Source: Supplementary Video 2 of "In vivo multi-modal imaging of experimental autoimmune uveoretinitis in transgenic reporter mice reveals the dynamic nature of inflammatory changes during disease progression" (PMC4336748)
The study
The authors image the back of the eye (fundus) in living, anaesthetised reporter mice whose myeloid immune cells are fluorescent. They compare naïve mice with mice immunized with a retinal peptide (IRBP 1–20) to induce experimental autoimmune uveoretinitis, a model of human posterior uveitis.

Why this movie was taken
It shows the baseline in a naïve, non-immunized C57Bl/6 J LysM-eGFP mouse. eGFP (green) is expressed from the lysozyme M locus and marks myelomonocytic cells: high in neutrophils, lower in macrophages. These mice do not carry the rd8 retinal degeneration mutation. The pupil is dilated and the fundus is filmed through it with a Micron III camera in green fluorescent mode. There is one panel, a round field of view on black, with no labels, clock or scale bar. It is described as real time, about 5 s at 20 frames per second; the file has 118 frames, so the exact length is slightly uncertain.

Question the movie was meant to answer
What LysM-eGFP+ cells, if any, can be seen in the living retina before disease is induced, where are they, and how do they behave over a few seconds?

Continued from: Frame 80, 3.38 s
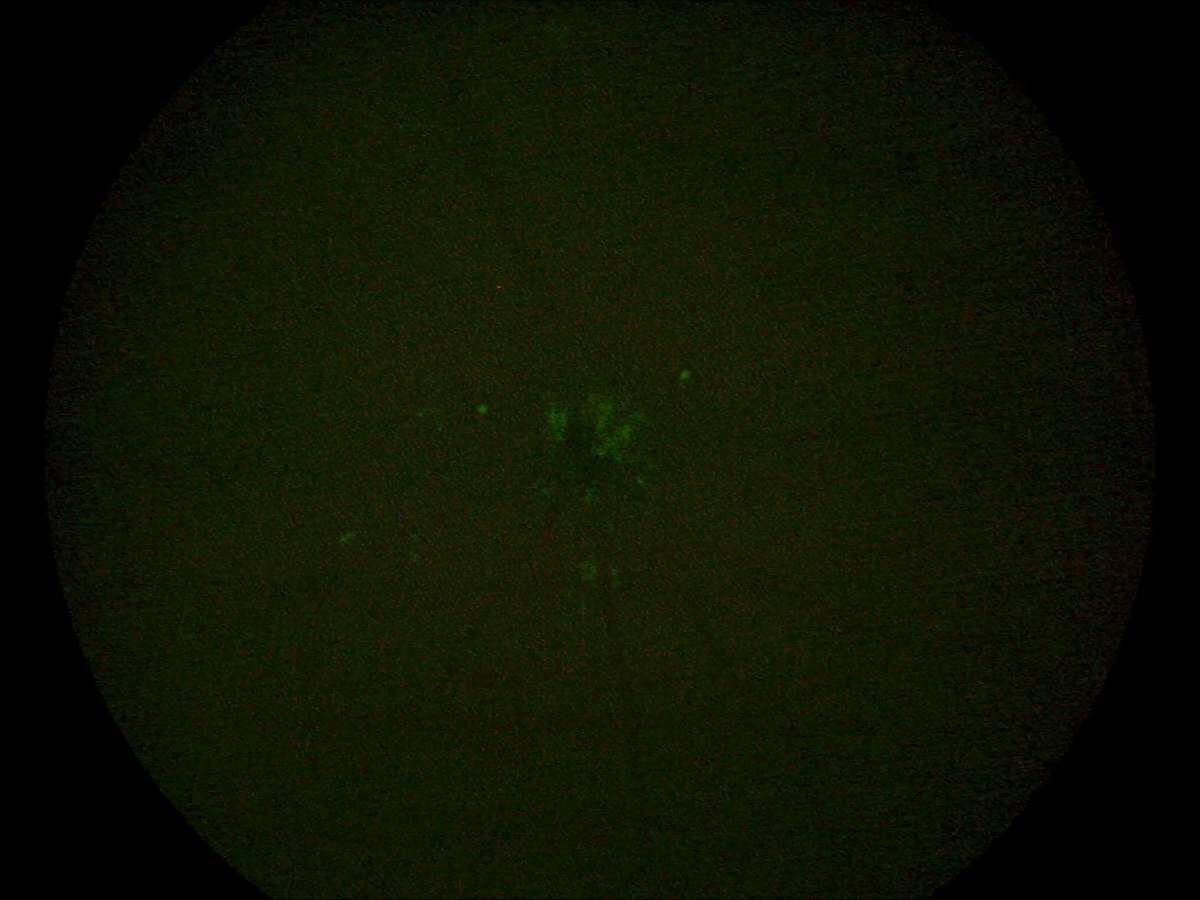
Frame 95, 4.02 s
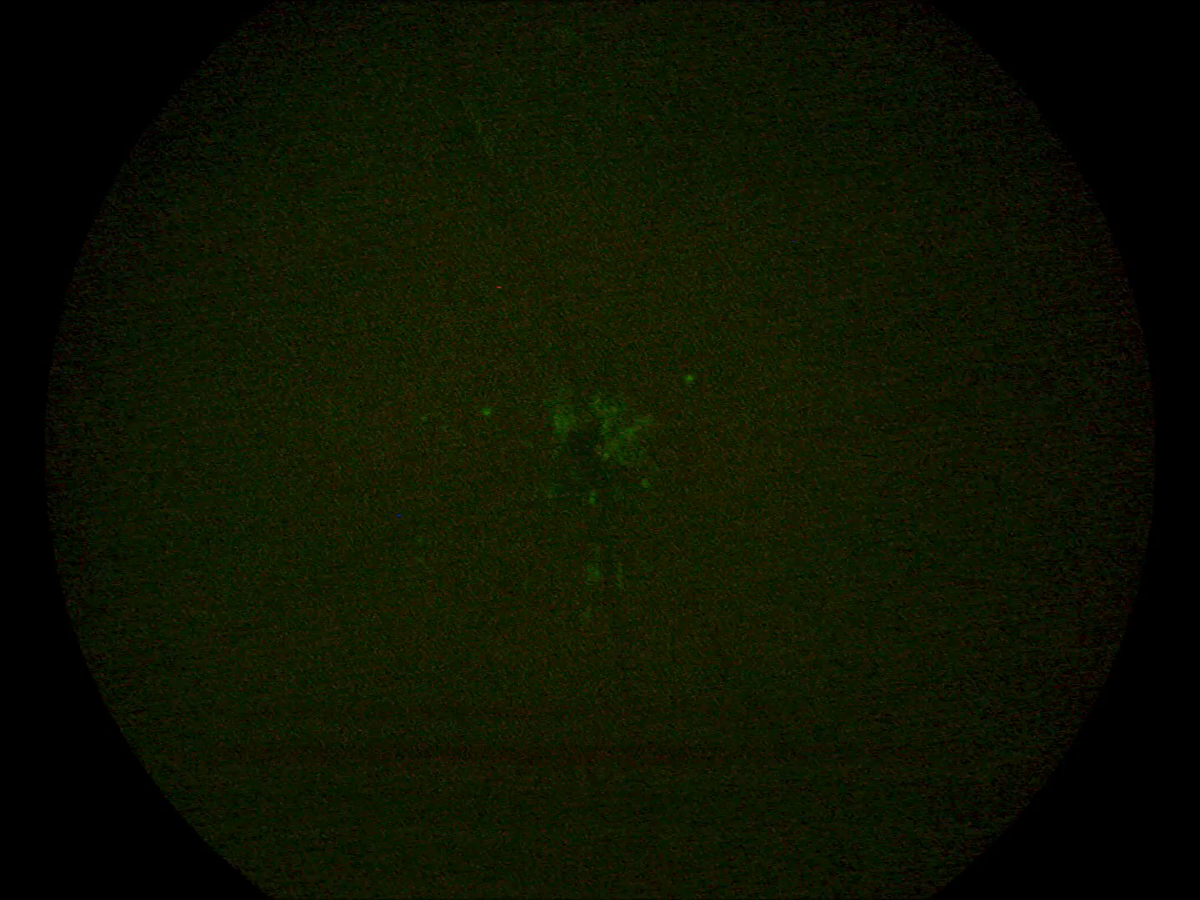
The naïve retina continues to deliver leukocytes through slow and fast routes without visibly retaining them. The slender eGFP+ cell seen at 3.38 s advances toward the disc by 3.50 s, then barely advances through 3.63 s, and is lost by 3.68 s. It was probably held at a capillary narrowing and then released or carried out of focus. Faint elongated signals beyond the nearby flanking cell at 3.72 and 3.80 s could be another transit.

Across the disc, a second leukocyte enters at 3.63 s as a drawn-out cell, is compact and very bright at 3.68 s, becomes a faint curved smear by 3.80 s, reappears further along at 3.89–3.93 s, and is gone by 4.02 s. It follows the winding route used at 0.00–0.30 and 2.65–3.21 s and stops at nearly the same first point, so this is most simply one cell pausing and stretching through a known bend.

A faint, straight streak far from the disc at 4.02 s lies along the large vein that carried a fast cell at 1.24–1.37 s, so it probably marks another. The disc-margin cells, flanking cells and paired patches remain.

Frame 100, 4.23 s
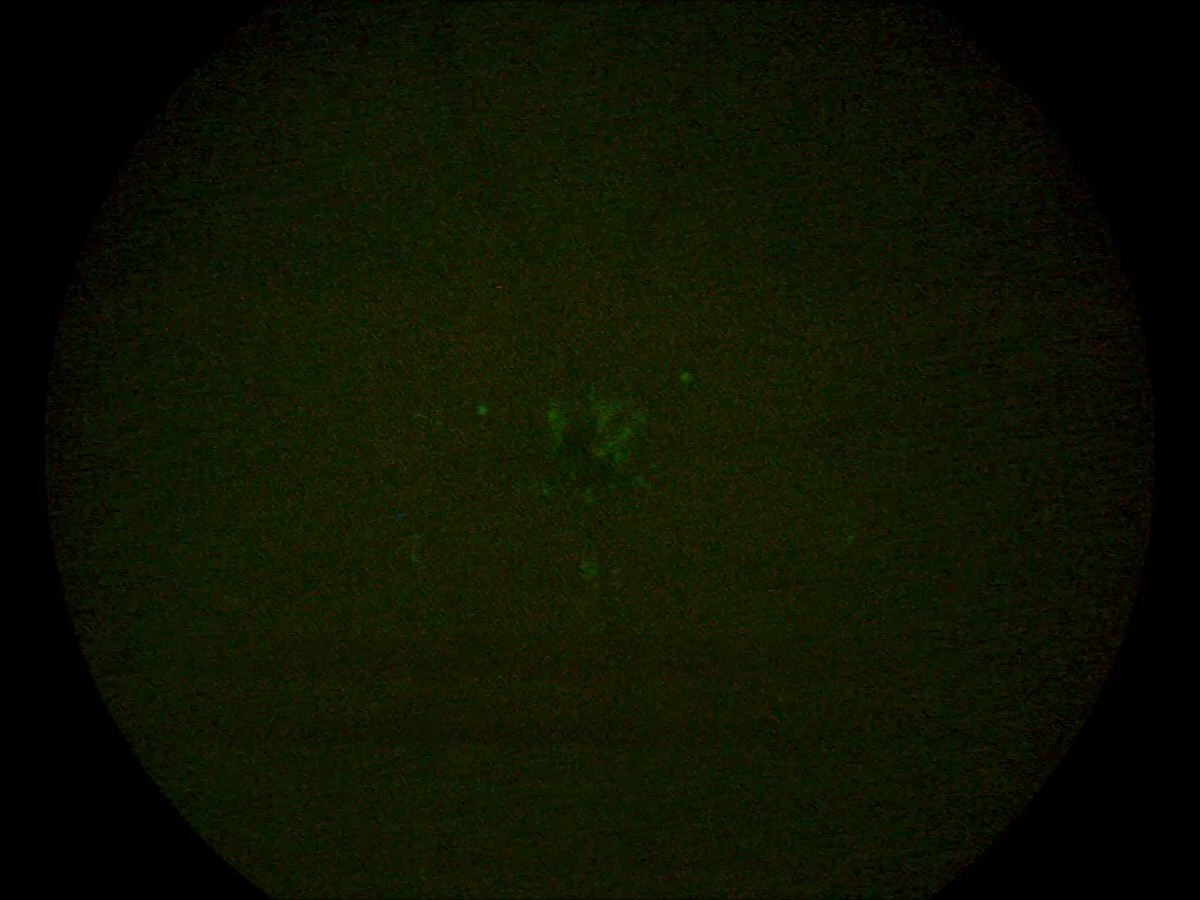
The naïve retina is returning a fast leukocyte to the disc through the large vein used at 1.24–1.37 s. The faint radial streak at 4.02 s was real: by 4.10 s it lies closer to the disc, and it advances again at 4.15 s and 4.19 s, reaching the margin before it is lost by 4.23 s. It keeps to one line and moves on by about its own length each time, as expected of a single cell blurred by flow during each exposure. In healthy mouse retina, neutrophils in the largest vessels also appear as streaks (PMC12283074).

Meanwhile another eGFP+ cell takes the slow, winding route already used by earlier leukocytes. It is elongated at 4.10 s, bends and stretches outward by 4.15 s, becomes compact and bright at 4.19 s where others also stopped, then fades slightly further out. Repeated stops there point to a fixed bend or narrowing rather than to properties of one cell. Across the disc, a weak signal that has been there since the start stays put, probably a dim resident.

The disc-margin and flanking cells persist, and the faint paired patches flicker in place.

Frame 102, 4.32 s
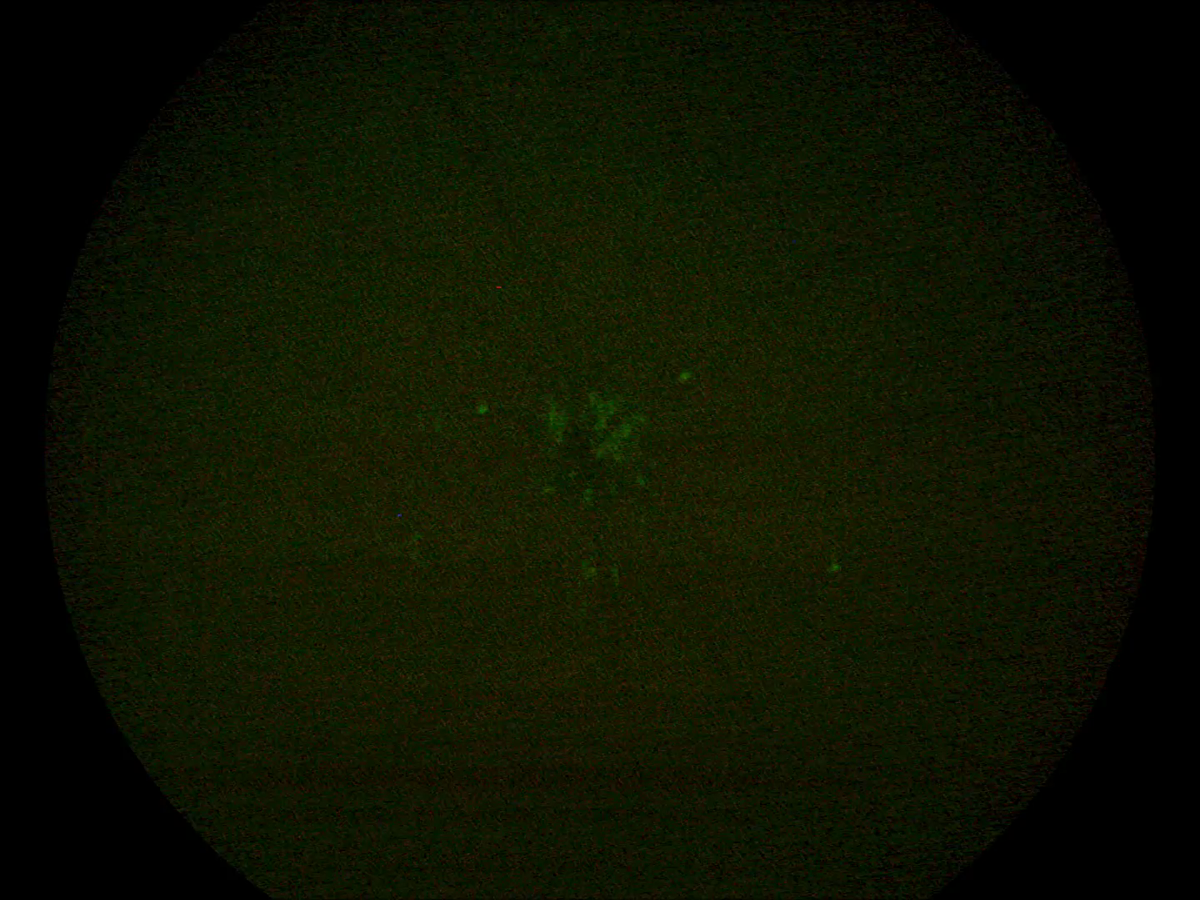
The naïve retina has a leukocyte slowing or pausing in a small vessel well out from the disc. The faint eGFP+ signal there at 4.23 s, probably the cell that was compact at 4.19 s, is replaced at 4.32 s by a compact, bright cell two to three cell lengths away, displaced sideways relative to the disc rather than toward or away from it. An earlier cell on this route made the same turn at 3.80–3.89 s, so one leukocyte rounding the bend and concentrating its light as it slows is the simplest reading. The link rests on one new image, since 4.27 s probably repeats 4.23 s, so a second cell arriving while the first left is still possible. Either way, the change is too fast for crawling.

On the opposite side of the disc, faint signals beyond the flanking cell and below it only flicker in their long-held places, fitting dim residents. The disc-margin cells, flanking cells and paired patches hold position and all look crisper together, which reflects image refresh rather than reporter expression.

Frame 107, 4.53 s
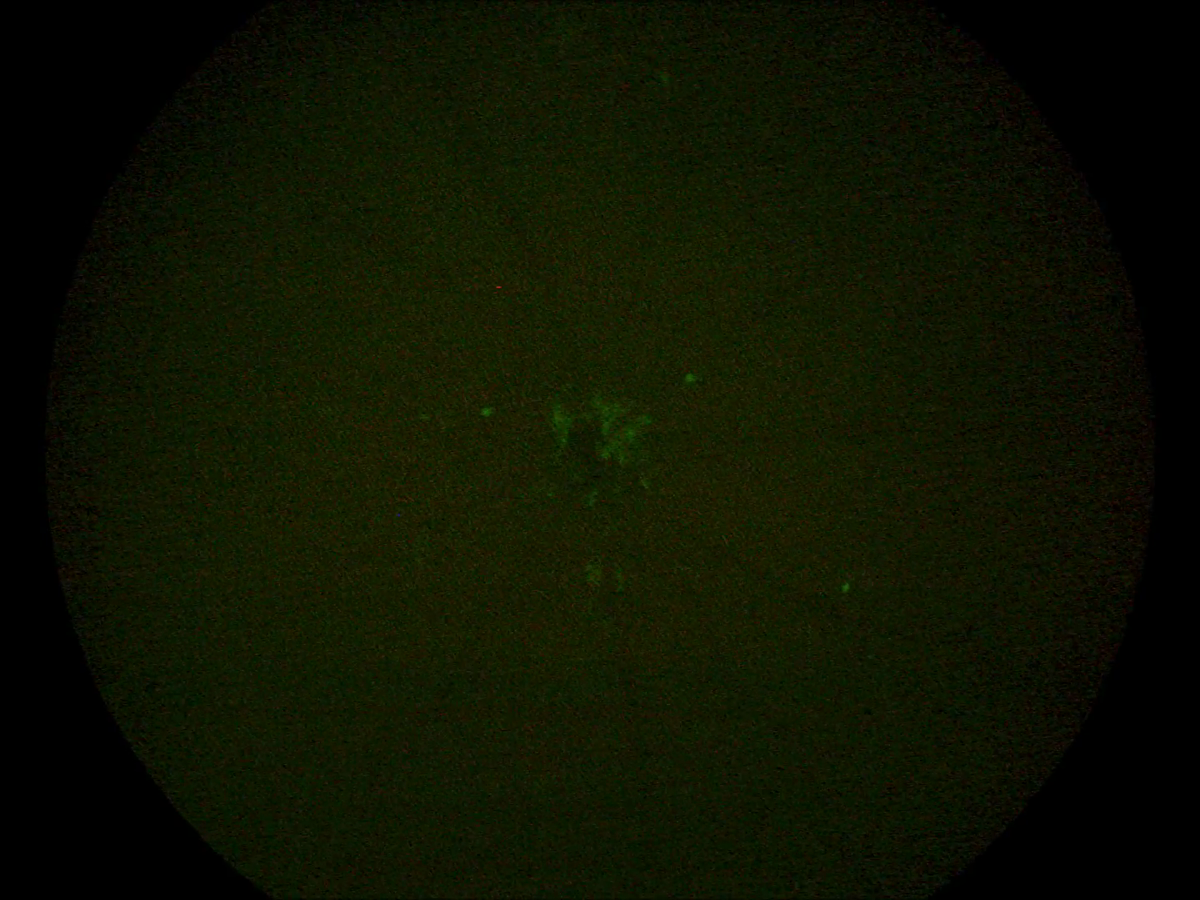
The naïve retina is letting its newly arrived leukocyte creep onward, so the slowing at 4.32 s has not become arrest. The compact, bright eGFP+ cell makes its largest step by 4.40 s, then advances in much smaller steps through 4.53 s. After allowing for the slight eye movement shared by the disc-margin and flanking cells, it travels roughly one to two cell lengths obliquely away from the disc, curving and becoming more slender. A stiff leukocyte deforming through a tight capillary segment would move this way, and the cell at 3.89–3.97 s left along the same segment. A weak endothelial tether could also slow it, but firm adhesion would not allow this advance, and free crawling is much slower.

Another faint signal far from the disc at 4.53 s may be a new transit. The dim spots just beyond the paired patches and to one side of the disc fade and flicker but keep their places, as residents near the detection limit would.

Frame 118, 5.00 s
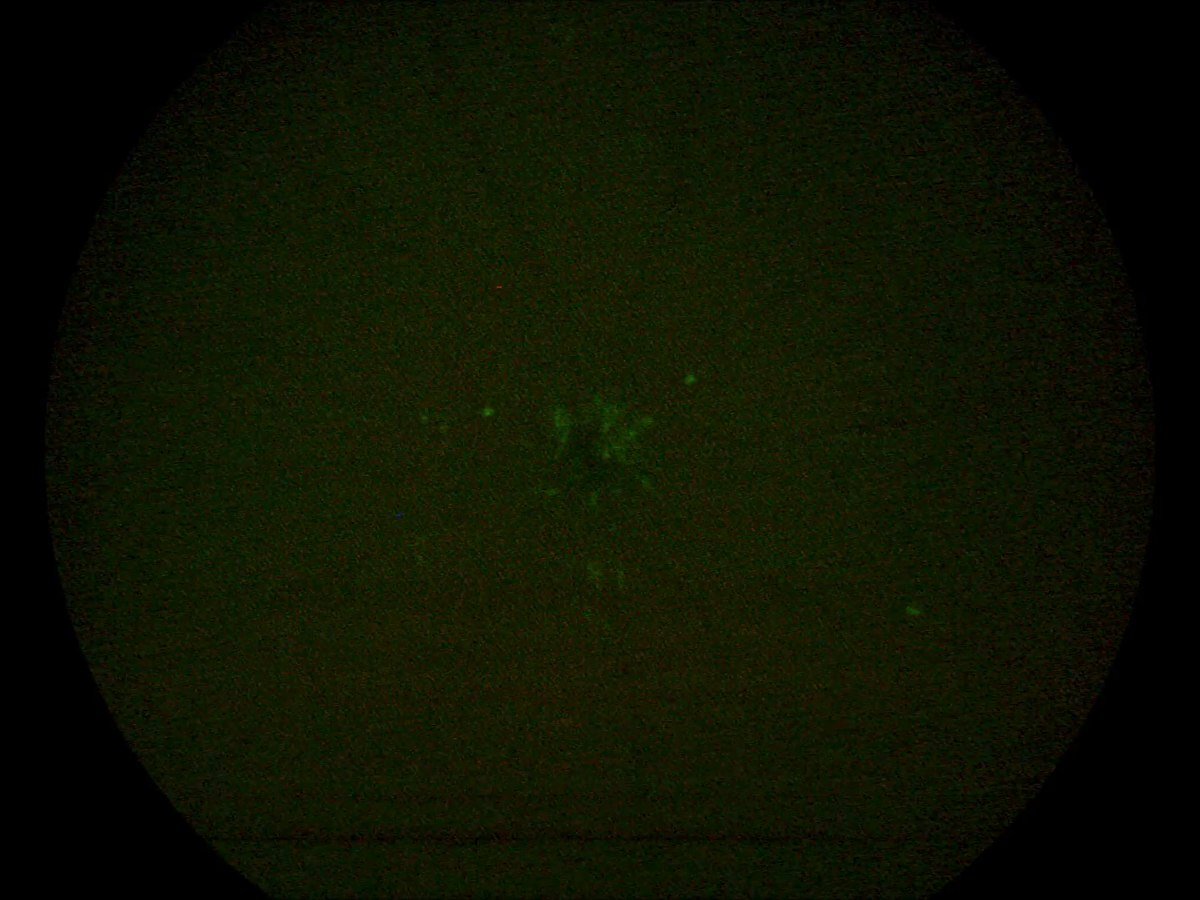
The naïve retina frees its creeping leukocyte, while others slow briefly elsewhere and move on. The eGFP+ cell stretches and dims by 4.62 s and is lost by 4.70 s, as expected once it clears a capillary narrowing. Another signal appears farther out by 4.91 s and is compact by 5.00 s, shifting mainly sideways relative to the disc. It could be the same cell, but the gap makes a second leukocyte equally possible.

The faint distant signal at 4.53 s was probably a real cell. It heads toward the disc, takes its larger steps by about 4.70 s, then creeps and brightens by 4.83 s before it is lost by 4.91 s. Beyond a flanking cell, another turns a corner between 4.66 and 4.83 s, becomes compact and is then gone. A cell at 1.75–1.88 s took this same turn, so here too one capillary route serves successive leukocytes.

The disc-margin cells, flanking cells, paired patches and dim spots nearby stay in place to the end, and no passing cell has visibly joined them.

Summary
The healthy retina keeps two groups of eGFP+ cells apart: a small stationary group at and around the optic disc, and leukocytes carried past in blood vessels. The disc-margin cluster, two flanking cells, paired patches and a few dimmer spots hold their places from 0.00 to 5.00 s, apart from a shared eye movement about twice a second, probably breathing, and flicker in the dimmest signals. They are probably resident macrophages.

The passing cells, probably neutrophils or monocytes, move too fast for crawling. Most travel slowly in the areas between the large vessels, which show as dark lines radiating from the disc. They stretch, bend, stop and move on, as leukocytes deforming through capillaries would. Successive cells take the same winding routes and stop at the same points: beside the disc at 2.09–2.22 and 2.78–2.95 s, and on one route farther out at 0.00–0.30, 2.65–3.21, 3.63–3.97 and 4.10–4.62 s. Faster cells streak along large vessels; two run to the disc in one vein (1.24–1.37 and 4.02–4.19 s). No passing cell visibly joins the stationary group, as expected of unactivated endothelium, although one distant cell is still in view at 5.00 s.

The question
The movie answers this partly. The naïve retina contains few visible LysM-eGFP+ cells: a group at and near the optic disc that stays put (compare 0.00, 1.67, 3.38 and 5.00 s), and brighter cells elsewhere that appear, travel and disappear within fractions of a second (0.00–0.30, 2.78–3.04 and 4.02–4.23 s). Location and behaviour are therefore fairly clear, and agree with sparse neutrophils seen in large vessels and capillaries of healthy mouse retina (PMC12283074). Cell type is not, because eGFP alone cannot separate neutrophils, monocytes and macrophages. Capillaries and depth are not seen, so capillary passage is inferred from paths and speeds. Five seconds cannot distinguish residents from firmly adherent leukocytes. Weak, deep or very fast cells may be missed, since flow smears their light.

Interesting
Leukocytes repeatedly stall and resume, and different cells do so at the same points. That favours a fixed narrowing or bend in the vessel over a property of one cell, although a sticky patch of endothelium would also be fixed. Neutrophils can briefly impede capillary flow in healthy retina (PMC12283074). I am confident of the repeated stops, but less so of their cause. A plasma dye with faster, higher-resolution imaging, with and without selectin or integrin blockade, could separate mechanical holding from tethering.

The repeated routes, including one to the paired patches (1.67–1.88 and 2.35–2.61 s) and one turning beyond a flanking cell (1.75–1.88 and 4.66–4.83 s), suggest that a few capillaries carry much of the leukocyte traffic. These may be high-flow paths, or only the ones in focus. Longer recordings registered to an angiogram would test it.

The stationary signal gathers at the disc, where the blood–retina barrier is thought to be weaker. In EAU, LysM+ cells enter the retina from the optic nerve head and main vessels (PMC5179567), so these cells sit near a later gateway; whether they help to open it is unknown. They could be perivascular, optic-nerve-head or vitreous macrophages, and weak autofluorescence may contribute. eGFP-negative controls, macrophage and Ly6G staining with depth imaging, and repeat imaging over days would help.

